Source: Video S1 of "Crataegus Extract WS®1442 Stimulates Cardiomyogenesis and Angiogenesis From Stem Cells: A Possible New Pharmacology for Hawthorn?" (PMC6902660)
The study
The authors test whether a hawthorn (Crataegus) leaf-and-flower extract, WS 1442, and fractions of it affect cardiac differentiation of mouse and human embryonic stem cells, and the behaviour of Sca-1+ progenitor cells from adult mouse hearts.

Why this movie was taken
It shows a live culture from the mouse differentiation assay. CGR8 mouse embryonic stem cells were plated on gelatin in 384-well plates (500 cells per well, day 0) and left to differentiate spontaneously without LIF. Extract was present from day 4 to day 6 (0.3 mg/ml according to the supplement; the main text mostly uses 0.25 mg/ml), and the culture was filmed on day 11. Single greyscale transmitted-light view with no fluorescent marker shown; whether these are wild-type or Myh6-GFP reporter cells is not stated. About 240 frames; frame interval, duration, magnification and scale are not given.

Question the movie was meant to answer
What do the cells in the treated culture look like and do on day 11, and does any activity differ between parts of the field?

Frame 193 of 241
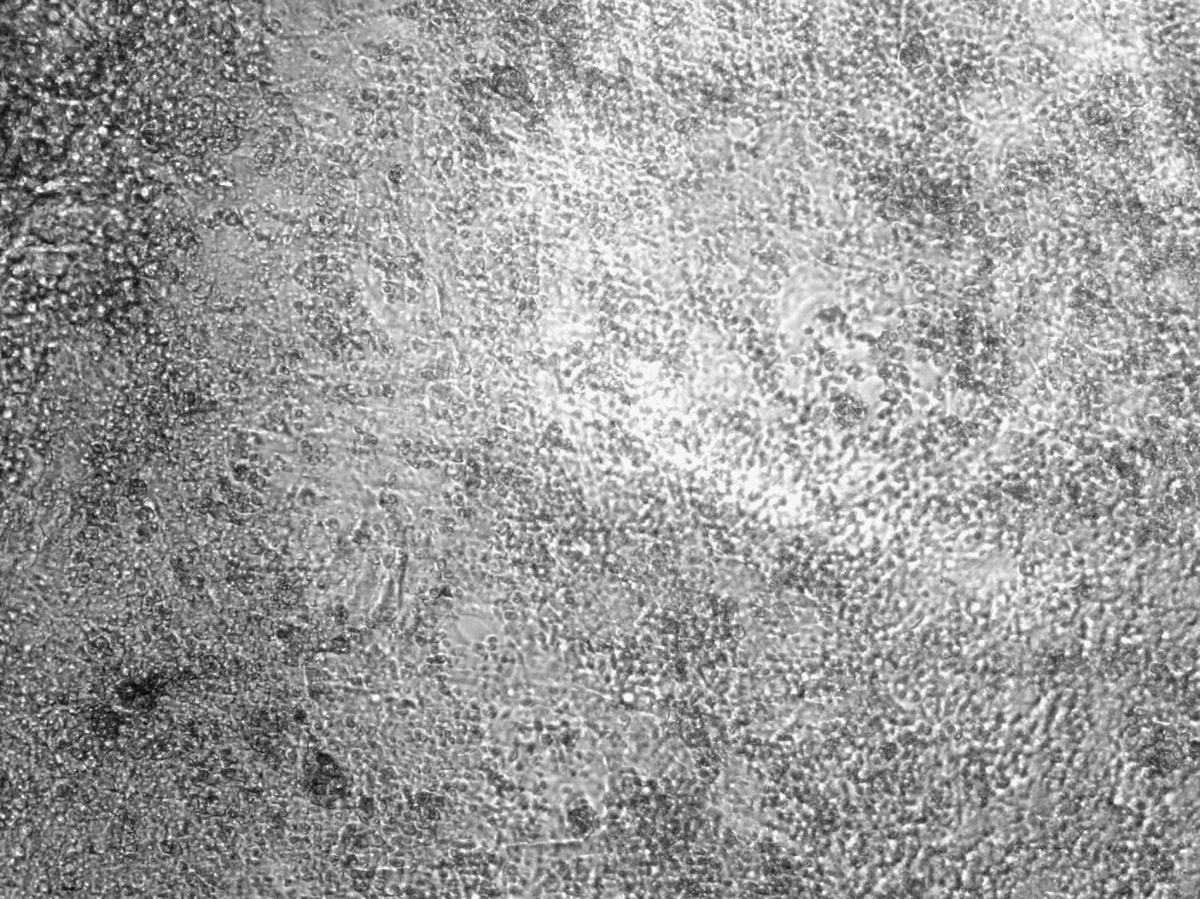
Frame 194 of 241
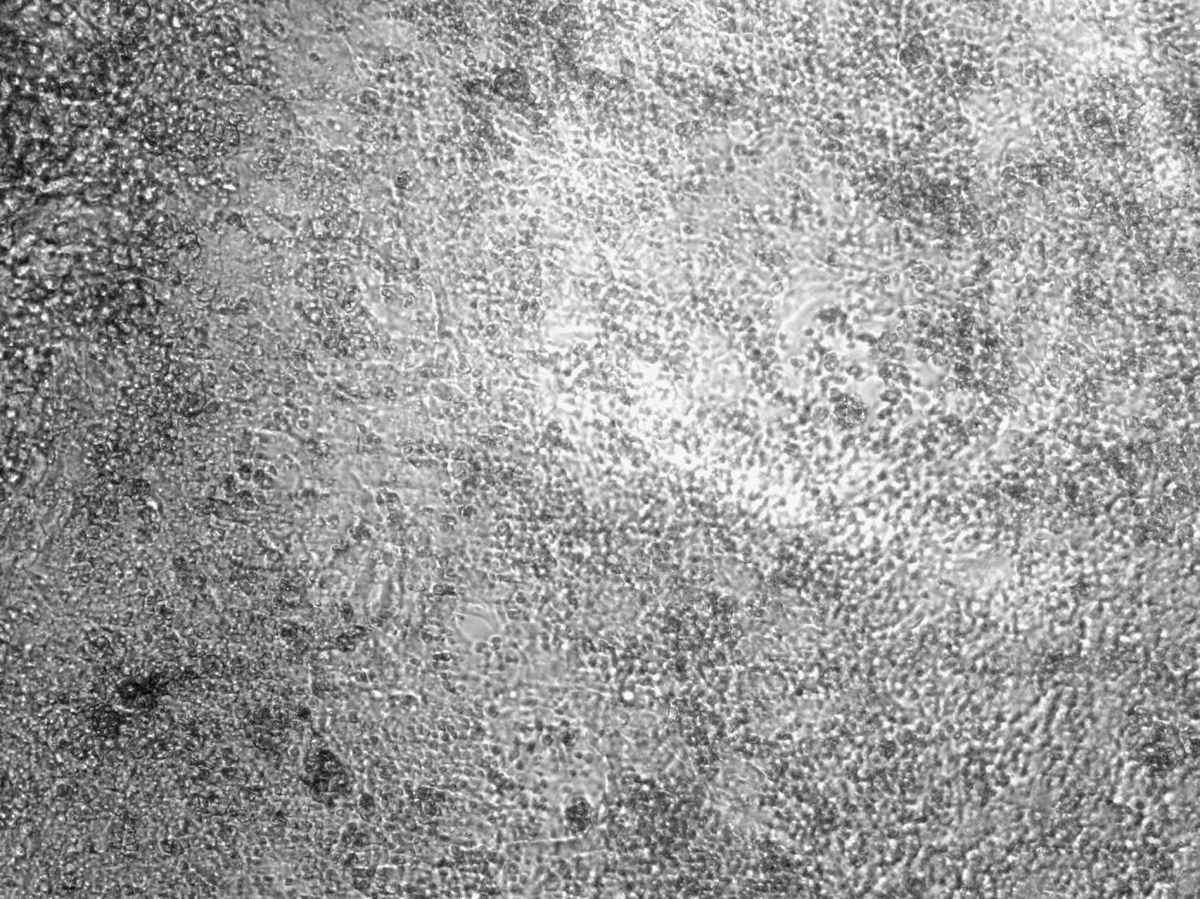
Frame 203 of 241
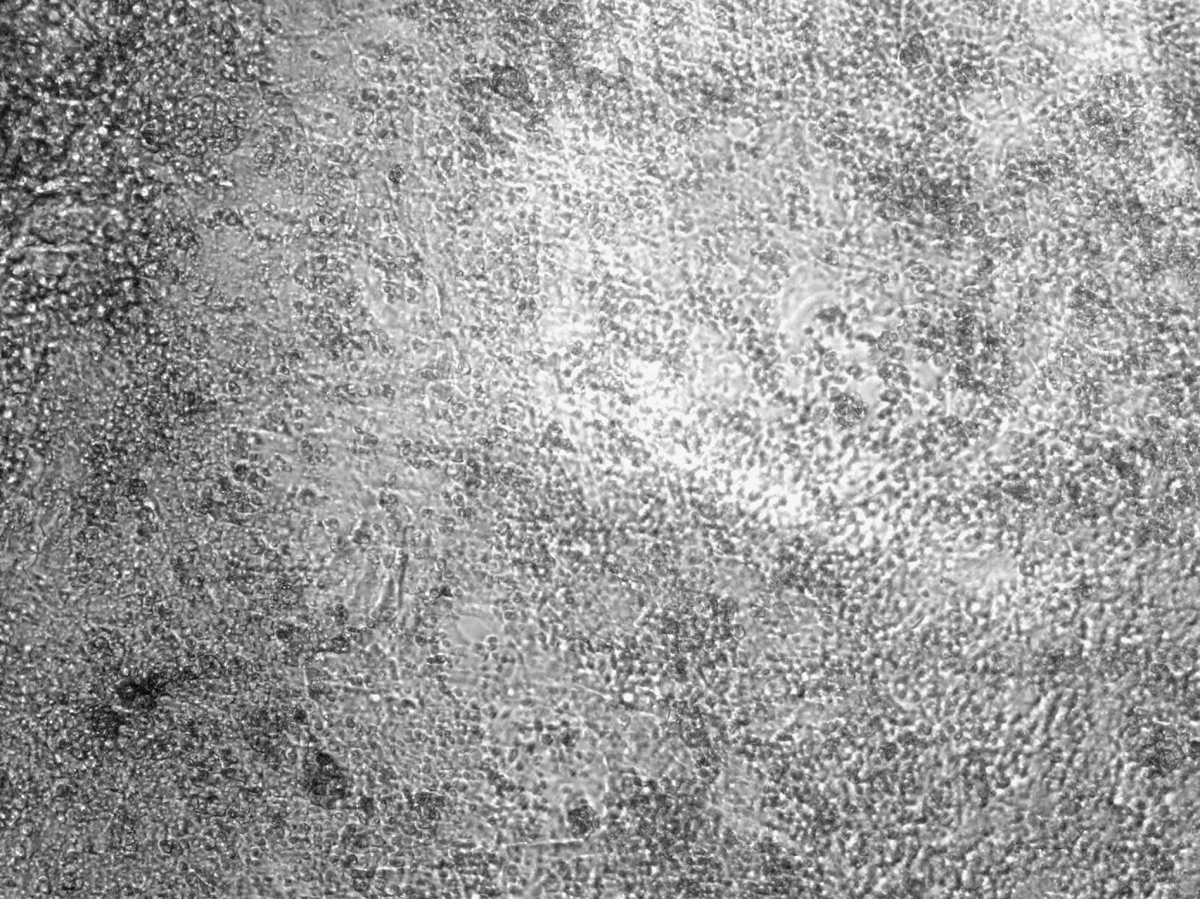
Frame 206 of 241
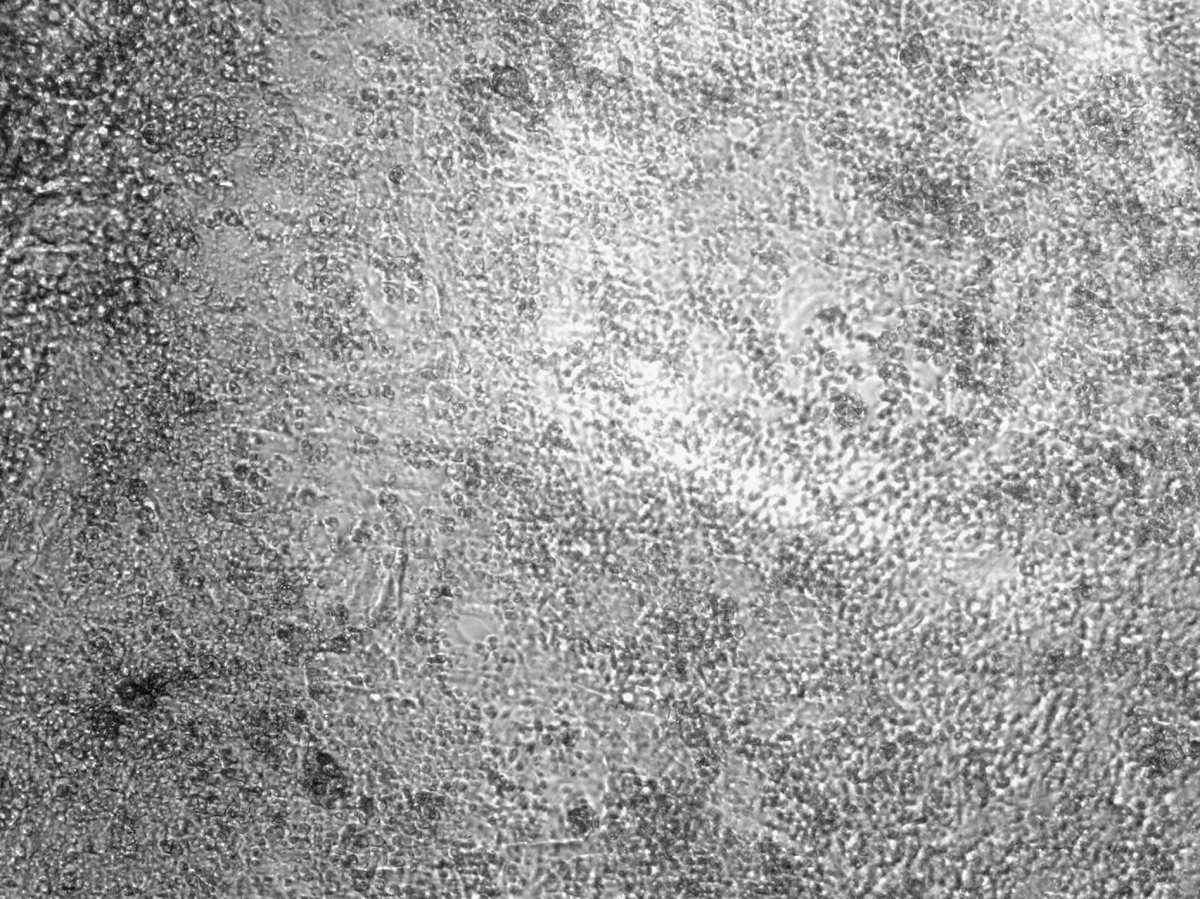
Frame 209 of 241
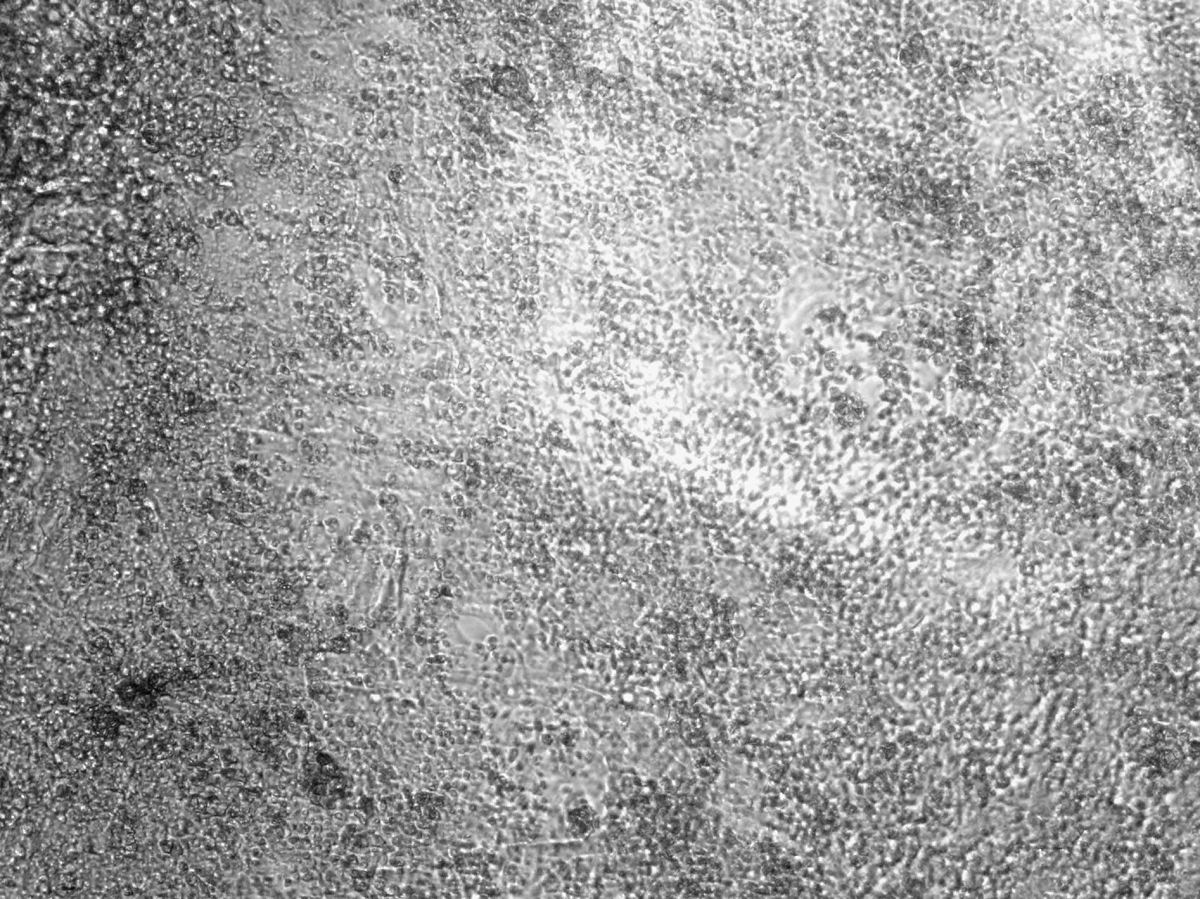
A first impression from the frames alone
The still dark patch could be the point on which contraction converges, and not inactive tissue. Seen in frames and notes: cells on the thick-edge side move toward the middle while far-side cells move the opposite way, and the patch between them barely moves. Simple mechanics: somewhere between two converging borders displacement must pass through zero even if the muscle there shortens fully. The earlier explanations (non-cardiac, uncoupled or stiff) do not include this. Inference: the patch may be strongly contracting tissue at a mechanical node, so judging beating by displacement would miss it. A curved row of cells borders the area, which could be an aggregate with tissue arranged around it, but that is uncertain without a marker.

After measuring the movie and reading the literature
One still patch shortens; its still neighbours do not
In one beating culture of heart cells grown from mouse stem cells, a small dark patch that barely moves is squeezed by about 2.5% in all 25 beats measured, while the still area beside it hardly deforms in any of them; whether the patch contracts by itself was not tested.

What could not be tested comes first: there is no calcium signal, muscle marker or depth information for this field, so whether any tissue contracts by its own force is inference.

The first reader proposed that a dark, still patch on the far side is where opposing contractions meet, and might be shortening strongly without travelling. The proposed test was local strain, and I ran it on 25 of the 26 beats.

Opposing motion is there: left-hand tissue moves right by about 3 px and upper-right tissue moves left by about 2 px. But the flows do not meet at the patch. The left flow dies more than 200 px short, and only 0.2-0.3 px reaches the patch from that side. The patch sits at the border between moving right-hand tissue and an almost motionless area.

Strain splits the still region in two. The dark patch shifts 0.57 px yet shrinks by 2.55% (SD 0.28), and by more than 1% in 25 of 25 beats. Window size, modest shifts of the box and artificial strains do not change this. Near-zero strain would have refuted the idea for this patch and was not found. The pit cluster (+0.13%) and pale belt (-0.34%) beside it stay within 0.5% in 25 of 25 beats, although the method recovers an imposed 2.5% there. They fit the older explanations: non-beating, uncoupled, stiff or anchored. A second dark patch is mixed, 11 of 25.

Several results weaken the node reading. Shortening is along one axis. Sharpness rises about 1% at beats, so tilt or focus change is possible. And 17% of the field shortens as much or more. Compression by neighbours remains open. I put active muscle in the patch at 50%.

Video 2 shows what a clear node looks like. At one focus, a nearly still centre shrinks by 6.5-6.8% in 11 of 13 activity peaks and not in the two smallest, inside a ring moving 3-4.5 px. So one motionless, strongly shortening node exists in this paper's movies, and the method finds it.

The source paper uses the movies only as illustrations: the passages read, Figures 1, 2, 4 and 5 and the supplement contain no movie analysis. The principle is already in print: PMC6895104 reports compressive strain at the contraction centre of beating cardiomyocyte tissue. What is left is one more instance, and a practical reminder to score such movies by strain as well as displacement.

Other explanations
1. Whole still area is a shortening node: against it, pit cluster and belt below -1% in 0 of 25 beats. 3%.
2. Patch passively compressed by upper-right tissue moving against an anchored plateau, or by tightening of the curved rows: for it, one-sided approach, uniaxial strain, and tissue just outside shortens by -2.04%. Against it, contraction elsewhere normally pulls. 30%.
3. Out-of-plane tilt or focus change: for it, sharpness +1.05% at beats. Against it, steady brightness and correlation 0.88; closer packing could also sharpen texture. Not excluded. 15%.
4. Tracking or compression artefact: against it, window and synthetic controls, box shifts, 25 of 25 beats. Below 3%.
5. Inactive tissue, the earlier explanation: fits the pit cluster and belt (25 of 25), not the patch.

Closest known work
PMC6895104 (passages opened), nearest: digital image correlation of spontaneously beating cardiomyocyte tissue finds compressive strain at the contraction centre and tensile strain on either side; it scores beating area by displacement above 0.14 um. Same: a contraction centre is a site of compression. Left as new: only this instance, a shortening and a non-shortening part within one still zone of one mouse ES culture.
PMC7511828 (passages opened): hiPSC-cardiomyocyte sheets with contraction from several sites and a centre that may be passively stretched; motion vectors, not strain.
PMC3984432 (passages opened): single cells analysed radially about a visually chosen beating focus.
PMC5805275, PMC8886216, PMC13492994: search results only, not opened.

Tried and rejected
Whole still zone as one node (0 of 25 beats in pit cluster and belt). Upper dark patch as a clean node (11 of 25). Quiet-frame noise as error (probably flattered by compression). Window size, poor texture and box placement as causes. Brightness change in the patch (absent). Sharpness change: present, about 1%, so tilt or focus is kept as a rival. Displacement as a proxy for strain across the field: Spearman -0.11 with divergence, -0.28 with the most compressive strain; grid points overlap, so p-values mean little. Video 2 node in every peak: 11 of 13, not all.

